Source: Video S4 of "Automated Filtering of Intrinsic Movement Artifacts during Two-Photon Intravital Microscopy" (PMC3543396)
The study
The authors image nervous tissue in living, isoflurane-anaesthetised mice by two-photon microscopy, where breathing, heartbeat and muscle or vessel tone move the tissue. They write an ImageJ macro that scores each frame by its difference from a reference frame and discards frames with high scores, and test it on several tissues.

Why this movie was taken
It is a test of the macro on spinal cord of a Thy1-eCFP x CX3CR1-eGFP mouse. Blue is eCFP (axons), green is eGFP (microglia), red is QTracker 705 injected into the blood to label vessels; the macro uses vessels as its reference channel. Left panel: original data. Right panel: the same recording after the macro, with each reference frame averaged automatically from neighbouring frames and a 75% percentile cutoff. The clock, on the right panel only, runs from about 1 s to 3 min 48 s. Scale bar 25 µm. Whether the cord was injured is not stated.

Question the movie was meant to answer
How do the original and processed recordings compare in image movement and distortion over time?

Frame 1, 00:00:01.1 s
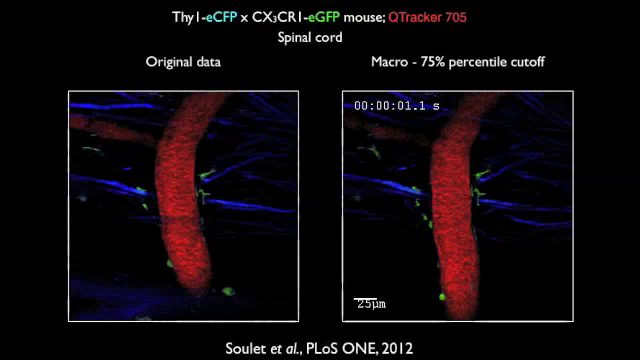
The mouse's dorsal spinal cord is carrying blood through a vessel about 40 µm wide, probably a venule, with a branch joining near its upper end. QTracker stays inside a sharp wall, so there is no obvious leak, and the fine dark streaks in the lumen are probably red cells, which exclude the tracer, smeared by flow during scanning. eCFP-labelled axons, which carry impulses along the cord, run mostly across the vessel's course. CX3CR1-eGFP cells sit close to the wall: some are short and branched, others rounded. The reporter also marks macrophages and monocytes, so the rounded cells may be perivascular rather than true microglia.

In a living animal, breathing and heartbeat push this soft tissue through the focal plane, and the experiment asks whether discarding displaced frames recovers its stable anatomy. The original already shows displacement within a single scan: a band across mid-vessel dims where an axon appears to cross it, and near the bottom the vessel fades out while diffuse axons and a rounded eGFP cell appear. In the processed panel the vessel continues to the bottom edge. The cord has therefore probably moved in depth mid-scan, most likely with a breath, rather than the vessel ending or a cell arriving.

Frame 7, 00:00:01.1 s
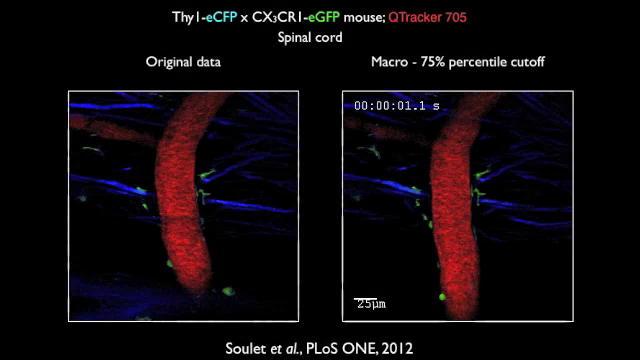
The cord shows no change here. The clock still reads 1.1 s, and the vessel wall, the axons and every eGFP cell hold the same place and shape in both panels, so this is almost certainly the same recorded scan held on screen. The stillness therefore says nothing about how steady the tissue is, how fast blood is flowing or whether the CX3CR1-eGFP cells are moving. Faint differences in grain within the QTracker-filled lumen are no larger than video noise and should not be read as passing red cells.

The two panels still differ along the lower vessel, where the original fades into diffuse axons while the processed one continues. That fits the earlier reading of a depth shift during the scan, but breathing as its cause can only be tested once later scans show whether the displacement recurs.

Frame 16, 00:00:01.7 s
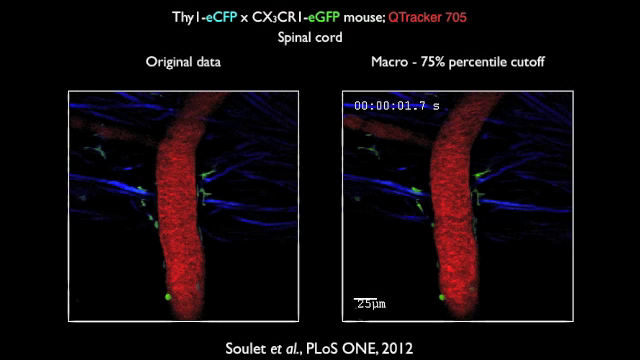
The cord has sprung back from its displacement, as expected of soft, elastic tissue after a brief push, probably a breath. In the original, the vessel again runs to the bottom edge, and the diffuse axons and rounded eGFP cell that had replaced it are gone. Two different round cells sit on the lower wall, about 34 µm apart: during the push only the upper one was in focus, and now the lower one is. The change is in depth, with no cell travelling along the wall.

The return passes through other planes. In the scan just after the push, the upper vessel and side branch dim, the eGFP cell beside the branch looks stubby rather than arched, and a cell among the axons brightens as the branched cells across the vessel fade. This scan is absent from the processed panel. Even now the upper vessel and side branch are dimmer in the original than in the processed view. These are changes of focal plane, not dilation or process movement.

The original now shows the very scan that the processed panel displayed at 1.1 s. The macro has therefore dropped the displaced scan and its recoil rather than repaired them. A breathing rhythm is still untested.

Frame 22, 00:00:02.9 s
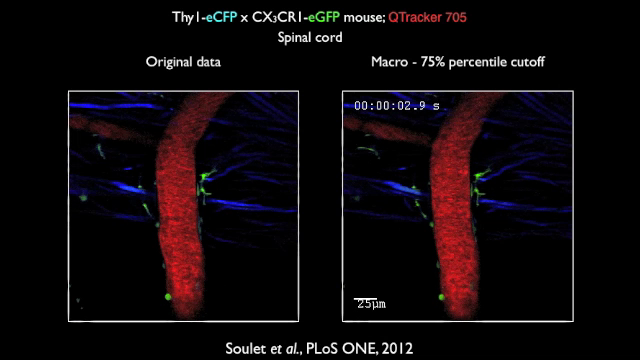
The cord is now near its resting position, with small depth shifts continuing under a nearly steady vessel. The QTracker-filled lumen keeps its width and course, and the rounded eGFP cell on the lower wall stays put, so there is no sign of dilation or of that cell moving. In the original, the upper vessel has filled in again, fitting tissue returning to the focal plane rather than restored blood flow.

The eGFP cell by the side branch shows the residual shift best. In the processed panel its outline goes from arched to descending and back within 1.2 s, while a faint rounded cell near the axons brightens, then dims. Microglia elsewhere remodel processes over minutes, so the focal plane is probably cutting different parts of the same cells. The brighter cell bodies in the original beside the opposite wall fit this too.

Filtering therefore leaves small axial movements in place. Breathing or heartbeat could drive them, but no rhythm is established.

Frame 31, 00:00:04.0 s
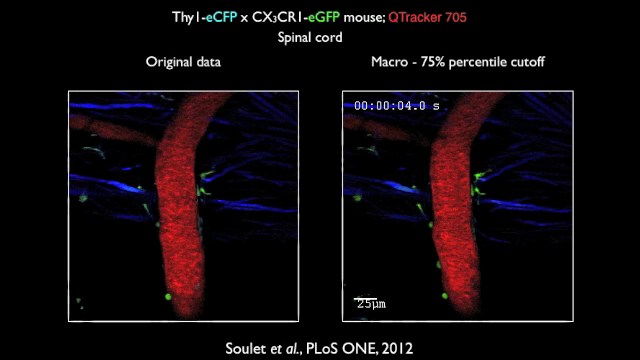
The cord is still moving a little, and at the end of the latest processed scan the tissue around the lower vessel starts to leave its place. There the near wall and the rounded eGFP cell on it move together by about 3 µm, while the upper vessel and the axons crossing beside it stay put. The cell is being carried with the wall, not crawling. The opposite wall hardly moves and the lowest vessel narrows, which fits a depth shift that cuts the vessel off-centre more than a purely sideways bend. Constriction is unlikely, because vessel muscle usually works over seconds. As the scan is recorded from top to bottom, a push arriving late in it would affect only the lower part; this may be the leading edge of another breath.

Depth also shifts between scans. Just before, the cell among the axons brightens as the branched cells across the vessel dim; those then recover, and a second cell on the lower wall comes into view. Cells at different depths would do this as the focal plane changes.

The original does not show the bend because it is one scan behind and has not reached it. The bent scan nevertheless passed the filter, so small distortions remain.

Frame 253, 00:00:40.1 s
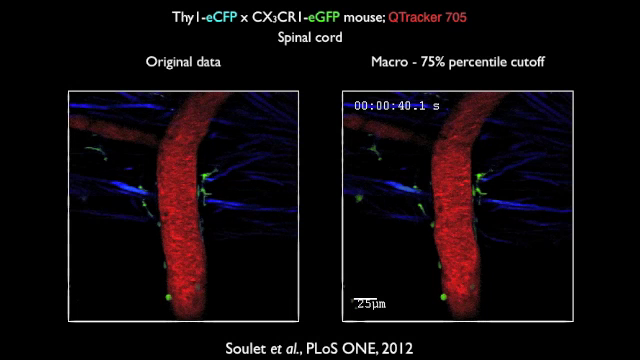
The cord keeps its arrangement over these 36 seconds while brief pushes keep arriving, so the tissue yields elastically rather than reorganising. The original shows eight of them, about 4 to 6 s apart. Each disturbs one band of a scan, or the end of one and the start of the next, for roughly 0.2–0.3 s. Between pushes the vessel stays about 40 µm wide with no obvious QTracker leak, and the axons and perivascular eGFP cells return to essentially the same places. The round wall cell remains attached, with no sign of net crawling.

Near 36 s the push is large: mid-vessel dims under a crossing axon, a diffuse axon bundle and an elongated eGFP cell appear, and the lowest round cell leaves focus. In the next scan the branched cells across the vessel nearly vanish while one beside the axons brightens, then the familiar plane returns. That sequence looks like recoil past the rest position. A recurring mechanical push of about 12 per minute fits slow, deep breaths. A faster regular push would leave a displaced band in almost every scan, and most scans here have none.

The processed view avoids the excursion near 36 s, but changing outlines of the cell by the side branch show that small depth shifts still pass.

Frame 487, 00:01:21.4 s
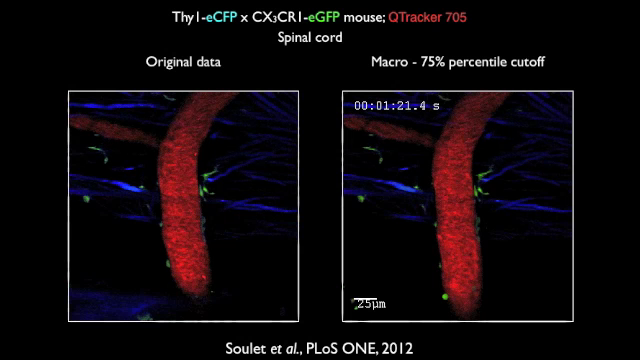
The cord keeps its internal arrangement over these 41 seconds: vessel width, axon courses and the attached round eGFP cell hold their relations, with no obvious QTracker leak or net cell crawling. The whole field has meanwhile slid about 2 µm along the axons. Underneath, brief pushes continue, nine of them in the original, about 4 to 5 s apart.

One scan near 1:16 dims at mid-vessel while a diffuse axon bundle appears, yet the round cell further down is in its usual place. When the clock reads 1:21.4 the disturbance falls later in the scan, cutting off the lower vessel and hiding that cell. With a scan taking about 0.57 s, the tissue leaves and largely returns within about 0.25 s. The next scan usually shows a weaker recoil. One slow push every few seconds fits a breath better than heartbeats, which in mice usually come several per second and should band each scan repeatedly.

The processed view is not free of this: at 0:51.6 it keeps a scan in which the lower vessel dims and shifts and another eGFP cell and faint axons appear beside it.

Blood is also moving: a bright streak 30–40 µm long appears inside the lumen for one scan. It is probably a QTracker clump or labelled cell smeared by flow; each panel shows the same passage at a different moment.

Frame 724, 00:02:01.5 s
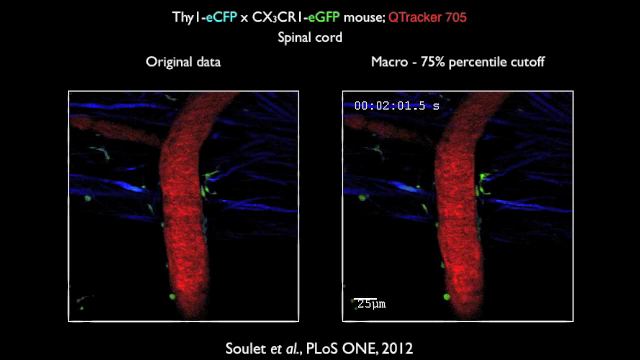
The cord ends this 40-second interval with the same internal layout: the processed view keeps the same vessel width, axon courses and attached round eGFP cell, with no obvious QTracker leak. The field as a whole has slid about 2 µm further along the axons. Nothing suggests lasting vessel tone change or cell migration.

The push recurs in stereotyped form, seven times and about 5 s apart. In the last of these in the original, axons cross the mid-vessel and a bright eGFP cell body appears at the wall, while the lower vessel stays normal. In the next scan the branched cells there dim and the cell among the axons brightens, as near 36 s, so the tissue probably overshoots as it recoils.

Between pushes, eGFP cells change in a repeating sequence of three scans: the rounded cell beside the axons brightens together with the faint distant cells, while the cell by the side branch cycles with its own timing. That suggests a small depth oscillation, not process remodelling. Its apparent period is about 1.7 s, but three scan intervals may simply match several heartbeats or another faster rhythm, undersampled.

The processed clock's jump from 1:59.2 to 2:00.9 means two scans were dropped around the next push, which the original has yet to show. The small oscillation still passes.

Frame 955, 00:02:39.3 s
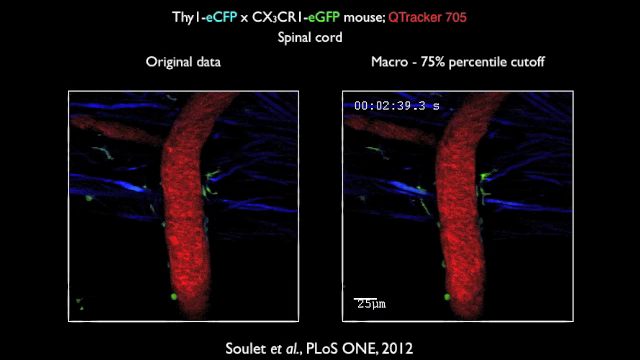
The cord holds its internal layout 38 seconds later, but it has not stayed exactly where it was. In the processed view the vessel keeps its width, the eCFP axons keep their courses and the round eGFP cell stays on the lower wall, with no obvious QTracker leak. Since the first seconds, however, all of them have slid together by about 6 µm along the axons. That is tissue drift, not cell migration or a change in vascular tone.

Eight more pushes cross the original, mostly 4 to 5 s apart with one gap of nearly 7 s. In the last, about four seconds before the end, the upper vessel stays normal while both lower walls shift the same way by roughly 5–10 µm, the lowest round cell disappears and diffuse axons with another eGFP cell enter at the bottom. A matching shift of both walls means displacement, not constriction or dilation. The next scan starts with the upper vessel and side branch still displaced, and its branched cells dim while the cell among the axons brightens. The overshoot seen after earlier pushes is thus repeated before the usual plane returns.

The processed view shows the first part of this push, at 2:33.5, and omits only the recoil. At 2:04.2 it also keeps a scan in which the lower vessel fades early. Smaller depth swings continue throughout.

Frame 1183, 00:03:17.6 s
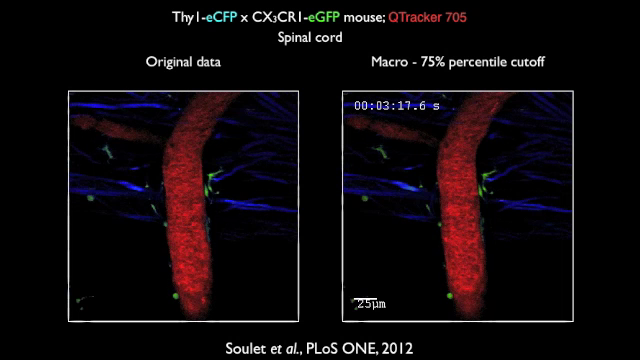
The cord keeps its internal layout after another 38 seconds while it goes on sliding slowly. In the processed view, vessel width, axon courses and the attached round eGFP cell are unchanged, with no obvious QTracker leak. Wall, axons and cells have moved together by about another 2 µm along the axons, nearly 8 µm since the start. The shared, steady movement is tissue drift, not crawling.

The original shows eight pushes, about 4 to 6 s apart. In the last, about two seconds before the end, axons cross the dimmed mid-vessel, and bright eGFP cell bodies appear on both sides of it. In the next scan the lower vessel bends, the branched cells dim and the cell among the axons brightens. That cell stays bright for another scan before the usual plane returns, so elastic recovery sometimes takes about a second.

A bright fleck in flowing blood, shown about two scans earlier in the processed panel, aligns the recordings. The processed clock's jump from 3:13.6 to 3:15.4 then matches the push and bent scans, while the milder recovery scan is kept.

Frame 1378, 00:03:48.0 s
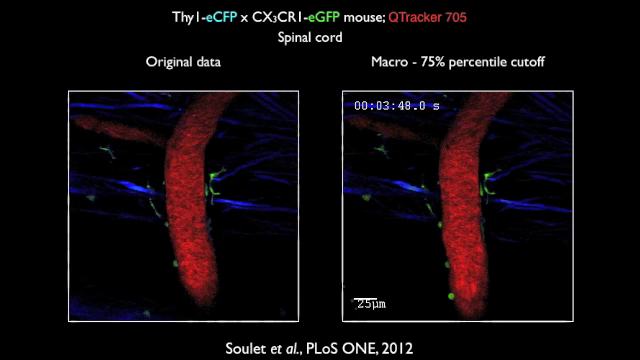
The cord ends the recording with the same internal arrangement, vessel width and axon courses and no obvious QTracker leak, but slid about 9–10 µm along the axons since the start, and it is still being jolted. The original shows seven pushes in this interval, about 4 to 6 s apart. In its final scan the lower vessel fades out, diffuse axons enter and the lowest round cell disappears.

The push before it began about 4.6 s earlier, at the bottom of one scan, and ran on into the top of the next. There the side branch brightened, the branched cells across the vessel dimmed and the cell body among the axons lit up; the usual plane then returned. The main displacement lasts about 0.3 s, followed by a weaker recoil lasting up to another second. Because one push can run straight from one scan into the next, little time goes unrecorded between scans. A faster regular push could therefore hardly be missed, and the spacing fits slow breaths.

Filtering kept the bent scan at 3:44.0 and removed the one after it, so it reduces large movements without removing them all.

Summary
Blood flows through a probable venule, crossed by eCFP axons that carry impulses along the dorsal cord and flanked by CX3CR1-eGFP cells. The soft cord is pushed by forces from the rest of the body and springs back. QTracker stays inside a lumen about 40 µm wide, with no obvious leak, lasting dilation or constriction. The original contains 48 pushes, 4.1 to 6.7 s apart (mean 4.9 s, about 12 per minute). Each moves the tissue for roughly 0.2–0.3 s, so part of the vessel fades while deeper or shallower axons and cells appear. The next scan usually shows the branched cells dim and a cell among the axons bright, as if the tissue recoils past its rest plane; recovery takes one or two scans.

Between pushes, small depth swings change which parts of the eGFP cells are visible, repeating every third scan. Beneath both, vessel, axons and cells drift together along the axons at a nearly steady 2.5 µm per minute: about 1 µm at 40 s, 6 µm at 2:39 and 9–10 µm at 3:48. The cells move with the tissue; I see no crawling.

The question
The movie answers it clearly for large jolts and only partly for the rest. Matching the texture of the blood shows that the processed panel is the original with 100 of its 400 scans removed and the other 300 kept unrepaired. The most disturbed scan of every push is gone. Some movement passes: three scans catch the start of a push (0:51.6, 2:33.5 and 3:44.0), as do smaller bends such as 4.0 s, milder recoil scans, the depth swings and the slow drift, probably because a reference built from neighbouring frames drifts too. A few ordinary-looking scans are also lost. By a simple frame-difference measure, mean disturbance falls by about a quarter and the worst scan by half. The price is gaps of one to three scans. The remaining scans are spread over the same playing time, so the panels can be several scans out of step and should not be compared instant by instant.

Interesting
First, the pushes are regular but slow. Under isoflurane, mice are reported to breathe 75–97 times a minute (PMC4858227), or 40–45 under deep anaesthesia (PMC10769950). Faster breathing sampled unevenly is unlikely, because it would leave a displaced band in nearly every scan. Slow, deep or gasp-like breaths are my best guess; another movie from the same authors labels cord depth shifts as breathing. I am confident of the rhythm, not the cause. Record respiration alongside the scans and vary ventilator rate.

Second, within scans the vessel's midline also wobbles by about 1 µm roughly every 0.25 s, near 4 per second. Seven such cycles fit three scans, which would explain why the cells seem to swing every 1.7 s. It could be the heartbeat, but 244 per minute is slower than the 290–490 reported under isoflurane (PMC10769950, PMC4858227). ECG with fast line scans would decide.

Third, the drift keeps vessel width and cell spacing, so it is nearly rigid. Changing posture or muscle tone, swelling, or slipping of the mount could cause it. Track bone and cord together, and repeat after death.

Fourth, the round eGFP cells hold their places on the wall for almost four minutes. Patrolling monocytes in other small vessels crawl about 9–12 µm per minute (PMC5742122), so these may be perivascular macrophages or arrested monocytes. I am fairly sure they stay put, but not of identity. Use z-stacks, CD206 staining and a CCR2 reporter.

